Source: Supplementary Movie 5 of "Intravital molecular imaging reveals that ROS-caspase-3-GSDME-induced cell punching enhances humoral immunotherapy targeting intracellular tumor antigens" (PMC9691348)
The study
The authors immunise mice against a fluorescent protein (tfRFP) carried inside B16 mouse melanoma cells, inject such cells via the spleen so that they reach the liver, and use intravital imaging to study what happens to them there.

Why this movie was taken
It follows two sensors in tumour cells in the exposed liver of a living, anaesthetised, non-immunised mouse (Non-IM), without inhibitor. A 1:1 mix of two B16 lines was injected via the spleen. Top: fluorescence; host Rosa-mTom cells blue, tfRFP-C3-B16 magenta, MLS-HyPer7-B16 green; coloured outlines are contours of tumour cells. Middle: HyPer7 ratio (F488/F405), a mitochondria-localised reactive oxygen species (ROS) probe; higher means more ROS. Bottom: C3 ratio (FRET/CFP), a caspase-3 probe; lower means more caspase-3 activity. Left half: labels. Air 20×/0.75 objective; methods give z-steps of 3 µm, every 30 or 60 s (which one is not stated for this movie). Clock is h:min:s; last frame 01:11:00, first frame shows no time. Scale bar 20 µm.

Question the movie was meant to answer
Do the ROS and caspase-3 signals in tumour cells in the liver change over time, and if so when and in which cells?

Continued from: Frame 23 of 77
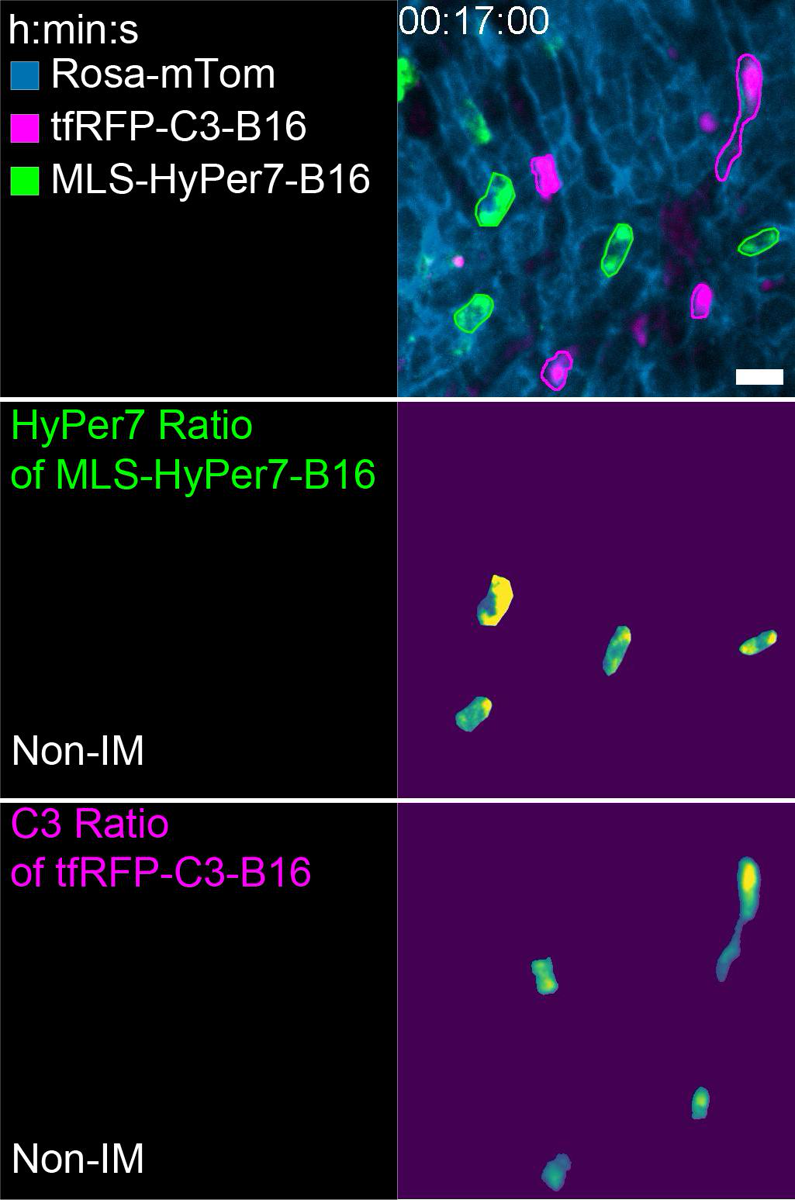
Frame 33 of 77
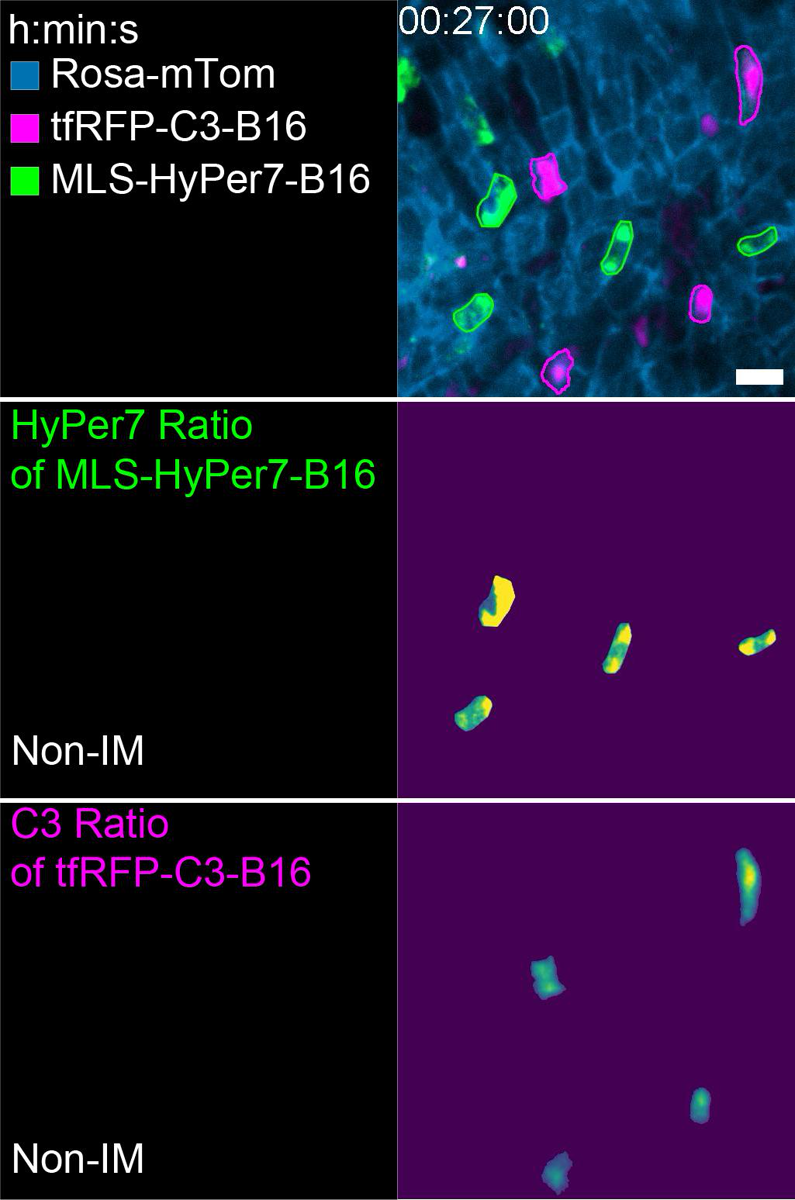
The B16 cells gain mitochondrial oxidation while the C3 ratio now starts a clear decline, without visible fragmentation of the outlined cells. Matrix ROS rises further in the middle and right-hand MLS-HyPer7 cells, which read high at both ends, where their probe is bright, and more slowly in the lower-left cell, whose mean ratio is now about twice that at 1 min. The first cell is high almost wherever its probe is bright; its low remainder lies in a dim region, perhaps the nucleus or background.

The C3 ratio falls by about a quarter of its displayed value in the compact, smallest and bottom tfRFP-C3 cells, and the largest cell's high core shrinks. Such a slope does not rule out caspase-3: with a C3 probe in B16 cells attacked by T cells in the liver, the ratio took about 20 min to fall in most dying cells and up to 1 h in some (PMC7681101). The similar timing in separate cells also fits bleaching of the FRET acceptor.

The largest cell is left as a body about 35 µm long whose front advances only a few micrometres. Its dim tail keeps its place from 16 to 20 min, drops out briefly at 19 min and is gone from 21 min, so it thinned below detection; retraction is likely but not seen.

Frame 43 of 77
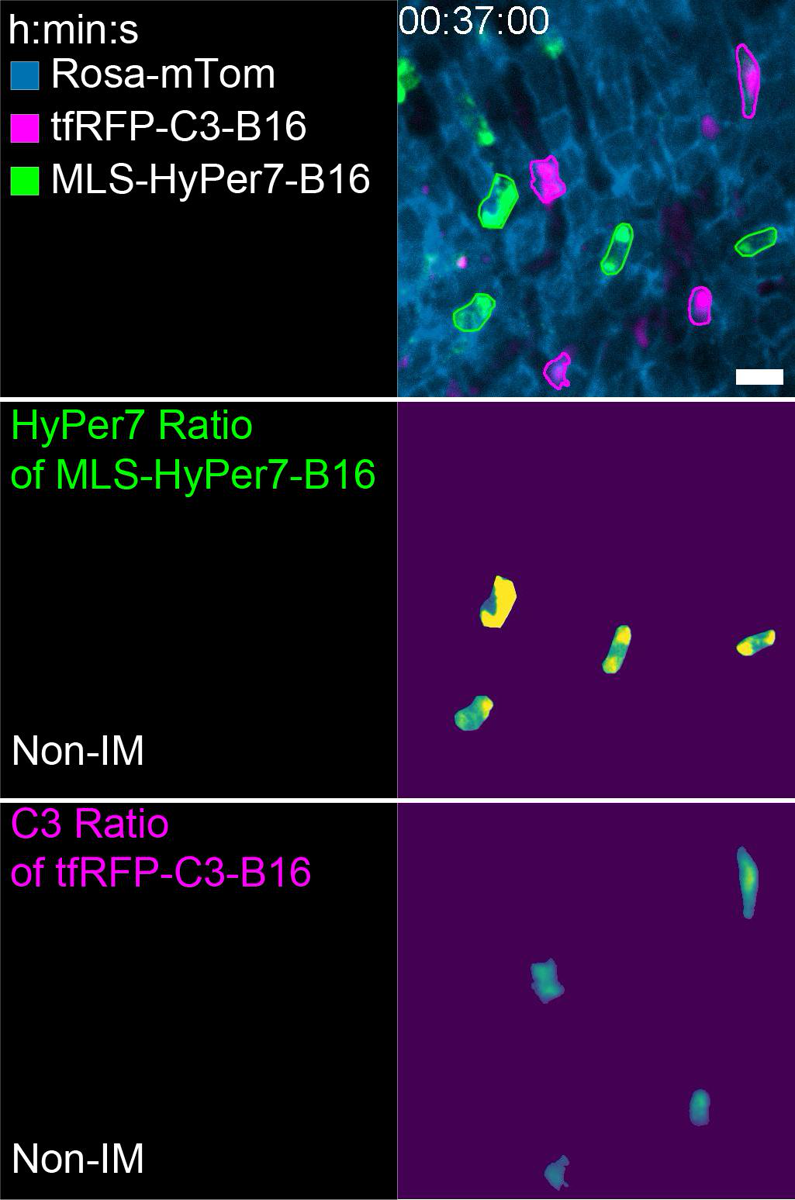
The B16 cells are now nearly stationary, and their sensors drift rather than switch. The C3 ratio falls further in the largest tfRFP-C3 cell's core and in the cell at lower right, and a little in the compact cell; the bottom cell hardly changes in ratio but shrinks and dims. Slow caspase-3 cleavage stays possible, since a C3 probe in dying B16 cells in the liver can take tens of minutes to fall (PMC7681101), but acceptor bleaching or loss of probe would look similar. The bottom cell's extension at 34-35 min comes and goes, so it is probably an unstable outline around a dim cell, not blebbing.

Mitochondrial ROS has largely levelled off, though a saturated display could hide further rise. The middle and right-hand HyPer7 cells have bright probe and high ratio at both ends, with a dim, low-ratio centre where the nucleus probably excludes mitochondria, so their high ends need not mean local oxidation. The lower-left cell settles at a milder level, as much of its bright probe stays intermediate.

A tfRFP spot, 2-3 µm across, brightens in place among host cells near the first HyPer7 cell. It could be tumour-cell material held by a host cell, or a particle drifting into focus.

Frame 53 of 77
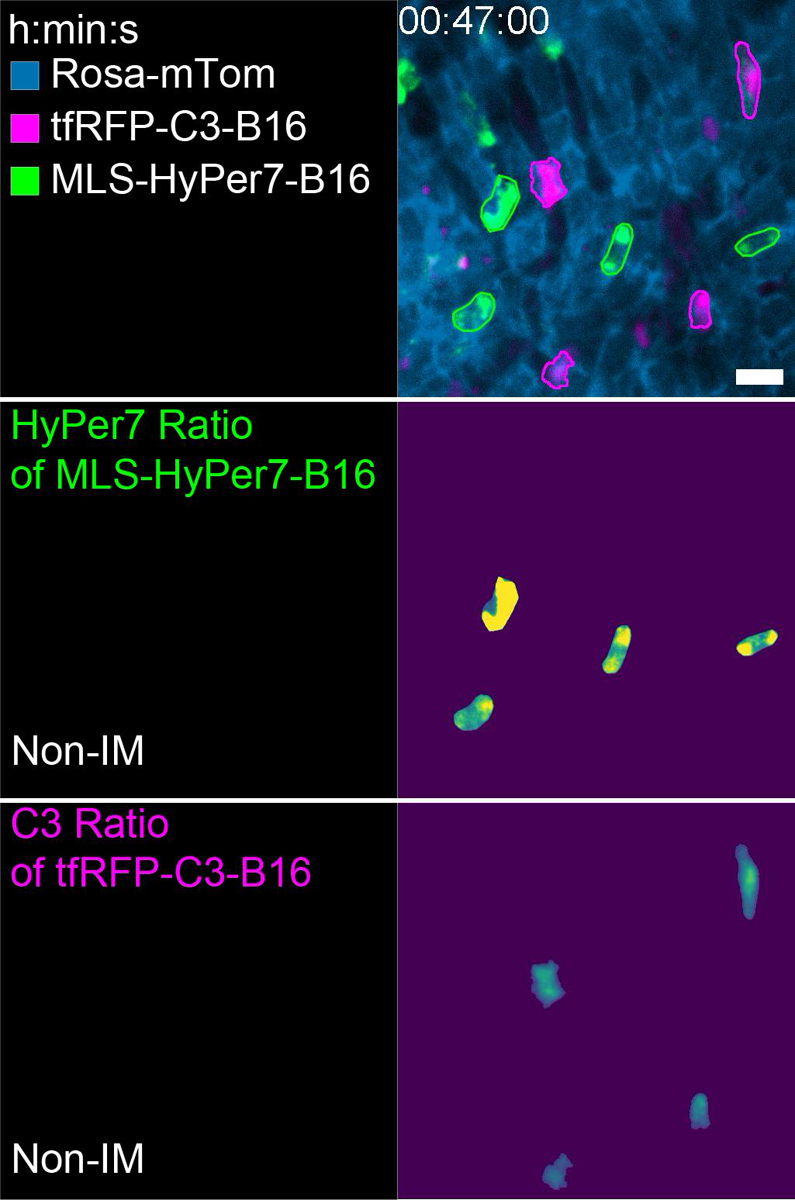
The lodged B16 cells have settled into a slow phase: none moves along its vessel, rounds up or breaks apart in these ten minutes. Mitochondrial ROS stays high in the first, middle and right-hand MLS-HyPer7 cells, so the earlier oxidation is sustained. The lower-left cell remains the mildest. Its high-ratio end disappears between 39 and 40 min, stays absent to 44 min and returns in part at 45 min, while the rest of the cell holds its ratio. The probe pattern and outline hardly change across these steps, so mitochondria moving through the focal plane are not supported. HyPer7 is reversible, but a whole zone switching within one minute while its surroundings hold suggests a mismatch between the two excitations at least as much as local reduction.

The C3 ratio edges down further, mainly in the largest cell's core and the cell at lower right, and hardly in the compact cell. Slow cleavage, bleaching and probe loss all remain open. The lower-right cell's wider outline at 39 min is gone a minute later, and the bottom cell's outline also flickers, so neither is evidence of apoptotic blebbing.

The first small tfRFP spot keeps brightening, and a second appears nearby from about 42 min, so particles smaller than a cell are accumulating there or coming into focus.

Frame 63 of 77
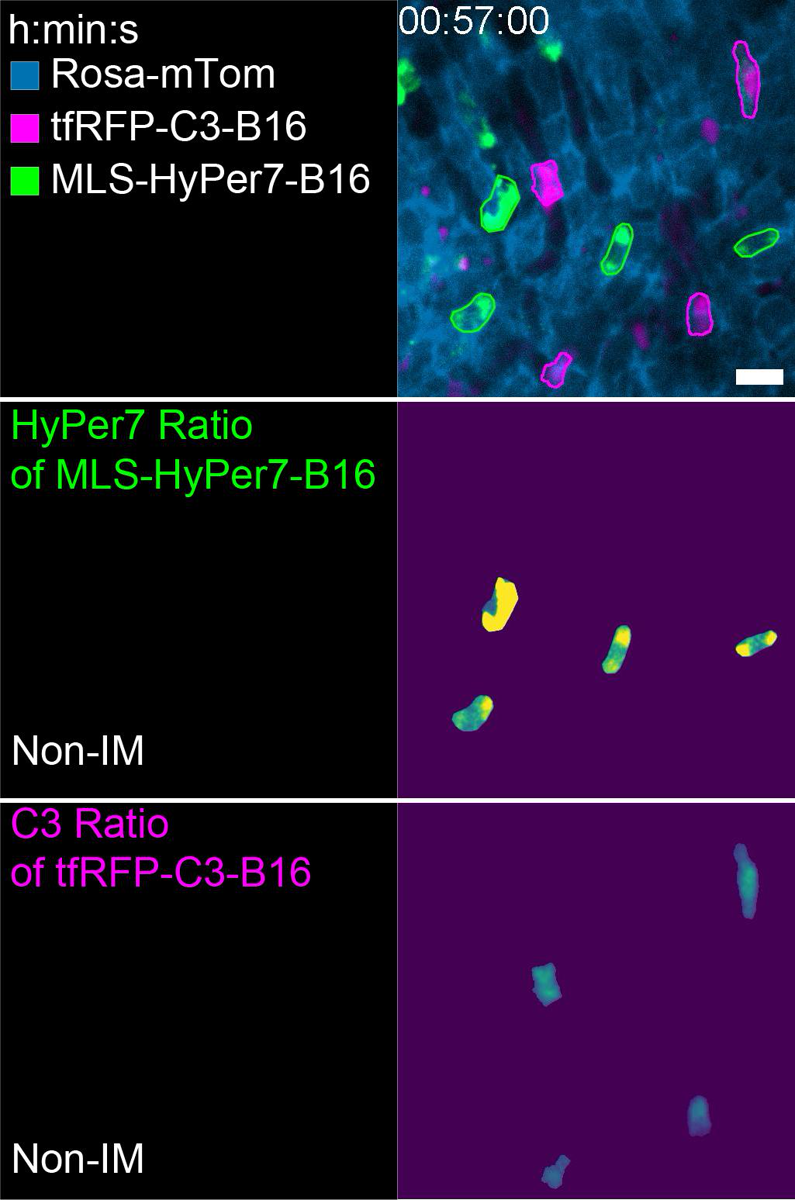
The lodged B16 cells stay on the same plateau: all eight hold their positions and none visibly breaks up. Mitochondrial oxidation persists in the first, middle and right-hand MLS-HyPer7 cells. In the lower-left cell, the high-ratio end strengthens by 54 min and is smaller but still present at 57 min, while the rest stays intermediate. Its probe pattern changes little, so this may be fluctuating matrix peroxide or mismatch between excitations, and not a lasting rise.

The C3 ratio slips further in the largest cell's core and most in the lower-right cell, which has now reached the low level of the bottom cell. The lower-right cell also loses much of its tfRFP brightness, mainly between 45 and 52 min. Sinking out of focus or leakage of probe could both do this, and background would then pull its ratio down; caspase-3 cleavage could accompany leakage but is not shown by it. The compact cell, the brightest, barely changes, so uniform acceptor bleaching is an incomplete explanation. The bottom cell's thin extension appears at 48, 50, 51 and 53 min and is missing in between, so it is probably outline flicker.

The two small tfRFP spots brighten in place without moving.

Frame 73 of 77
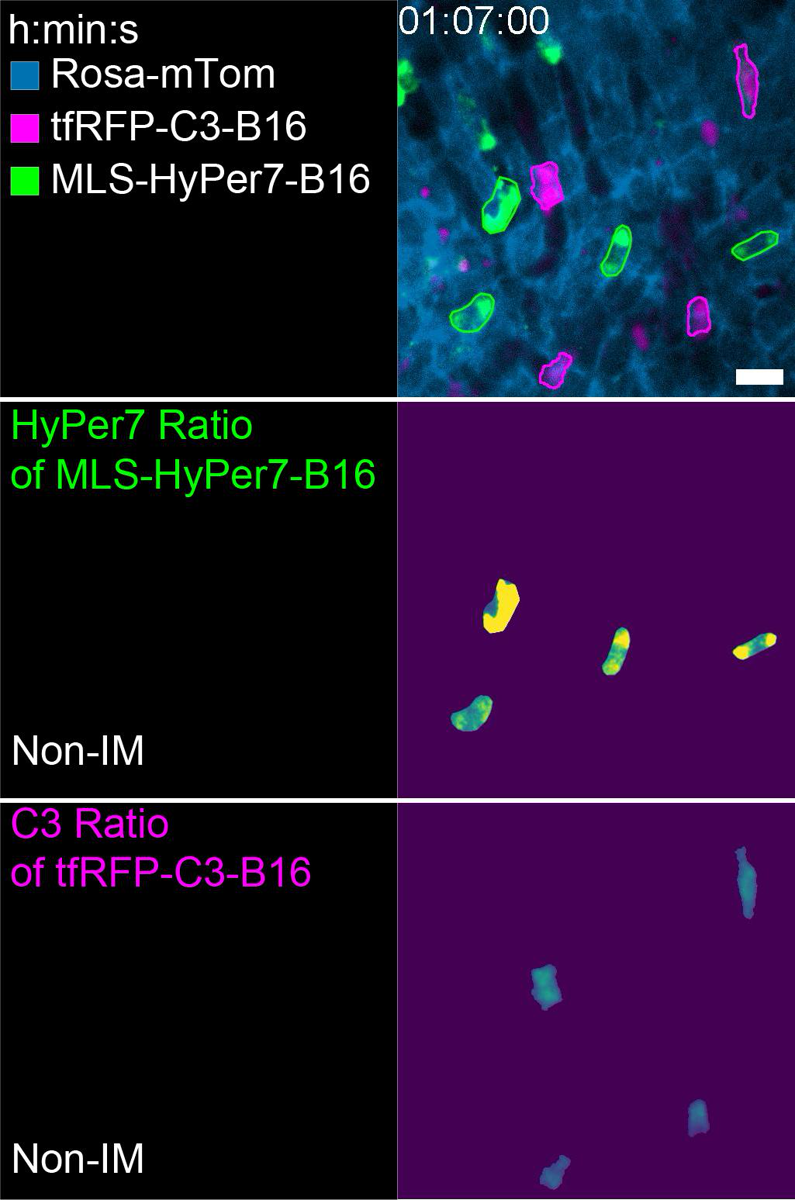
The lodged B16 cells hold their positions, and the only clear sensor change is again local, in one cell. The lower-left MLS-HyPer7 cell's high-ratio end first grows to about an eighth of the cell at 63 min, shrinks slightly by 65 min and is gone at 66 min, leaving only scattered specks at 67 min. The probe is still visible there, and its pattern and the cell outline barely change during the loss, so neither signal loss nor mitochondria leaving the focal plane explains it well. Matrix peroxide may have dropped enough for cellular reductants to reset the reversible sensor, but the sudden switch also fits a mismatch between the two excitations. The first, middle and right-hand cells stay oxidised, which argues against a field-wide drop in ROS.

The C3 ratio slips further in the largest tfRFP-C3 cell's core and very slightly in the lower-right and compact cells, so the decline is flattening out. None of the four rounds up or fragments. The intact shape argues against late apoptosis, but slow caspase-3 cleavage cannot be excluded.

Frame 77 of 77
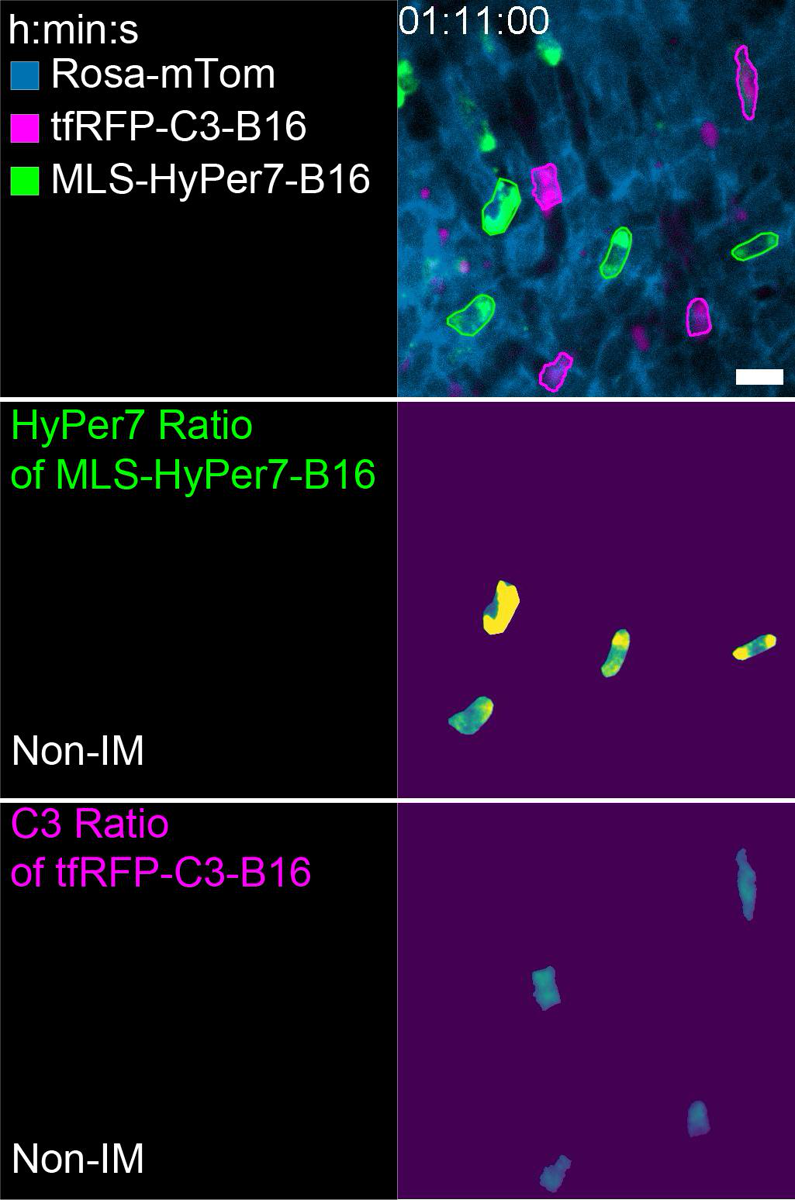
The lodged B16 cells end the recording on the same plateau. In the lower-left MLS-HyPer7 cell, the high-ratio end comes back in small part at 69 min and shrinks again by 71 min, so its earlier loss was a fluctuation and not a lasting fall in mitochondrial oxidation. The outline spreads at the opposite end at 68 min, yet the probe pattern hardly changes, so the fluctuation is as likely to come from how the two excitations overlap as from HyPer7 being reduced and reoxidised. The other three HyPer7 cells keep their high zones.

The four tfRFP-C3 cells show no further clear drop, rounding or fragmentation. Over 71 min, mitochondrial ROS probably rose in all four HyPer7 cells, mainly in the first half hour and least in the lower-left one, although repeated illumination could have contributed. The C3 ratio sank in all four C3 cells, beginning around 15 min, after the HyPer7 rise had started in neighbouring cells. A fall lasting tens of minutes is within the range reported for a C3 probe in dying B16 cells in the liver (PMC7681101), so caspase-3 activation is possible here without visible apoptotic breakup; bleaching, dimming and focus remain alternatives. The small tfRFP spots persist, and a third is faintly visible near the right-hand HyPer7 cell.

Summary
B16 cells injected via the spleen reach the liver in portal blood and probably lodge in sinusoids between hepatocytes. The unclocked frames show host tissue without tumour cells, probably before injection; at 0 min tumour cells are present, so their arrival is mostly unseen. HyPer7 reports oxidation of the mitochondrial matrix, and the C3 ratio falls when caspase-3 cuts the probe.

By 1-2 min, four MLS-HyPer7 and four tfRFP-C3 cells are in view. The largest C3 cell squeezes through a narrow stretch, mainly at 14-16 min; its dim tail is lost from view by 21 min. The HyPer7 ratio rises in all four cells, from about 4-6 min in the cell beside the compact C3 cell and in the lower-left cell, then in the middle and right-hand cells; it levels off near 30 min. The lower-left cell plateaus lower, and its high end switches on and off. The C3 ratio declines in all four C3 cells from about 15 min, levelling earlier in the compact cell than in the largest and lower-right cells. No outlined cell rounds up or visibly fragments, but small tfRFP spots appear from about 25 min.

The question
Largely answered for the signals, not for their cause. Mitochondrial ROS probably rises in all four HyPer7 cells between frames 7 and 33 (1-27 min), roughly doubling the mean ratio in three, with a smaller rise in the right-hand cell, and persists through frame 77; the display may hide further rise. The C3 ratio falls afterwards: compare frame 23 (17 min) with frames 53 and 77. With a C3 probe in B16 cells killed by T cells in the liver, the fall took about 20 min in most cells and up to 1 h in some (PMC7681101), so this slow decline is compatible with caspase-3 activation. In the companion movie with NAC, HyPer7 ratios stay mostly low and the two brightest C3 cells stay at or near the top of the display for 40 min or longer. If imaging and display match, that argues against light alone causing the HyPer7 rise and weakly against bleaching, since saturation could hide a fall. Dimming and focus remain alternatives. The sensors sit in different cells, so the order within one cell is unknown, and there is no immunised mouse.

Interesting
1. The largest tfRFP-C3 cell passes a narrow stretch by swelling its leading end while its rear empties (frames 18-23). Blood pressure or actomyosin contraction could drive this. I am fairly sure of the passage, unsure of the force. Labelling plasma and endothelium, and pretreating cells with a myosin inhibitor, would test it.

2. Two tfRFP spots, 2-3 µm across, brighten in place near the first HyPer7 cell, one from about 25 min and one from about 42 min; a short tfRFP strand beside the bottom C3 cell fades by 17 min. An unoutlined HyPer7 patch is reduced to a compact end with a dim remainder by 22-27 min. These could be fragments, material taken up by host cells, or shifts in focus; another movie of a non-immunised mouse shows tfRFP particles forming beside tumour cells within the first hour. Confidence is moderate that the spots are new in this plane, low on their origin. Full z-stacks with a membrane-integrity dye and a phagocyte label would help.

3. The lower-left HyPer7 cell loses its high-ratio end within one minute (39-40 and 65-66 min) and regains it, with hardly any change in probe pattern. Rapid local reduction or mismatch between the excitations could do this; I favour mismatch. Fast alternating excitation and an oxidation-insensitive HyPer7 would separate them.

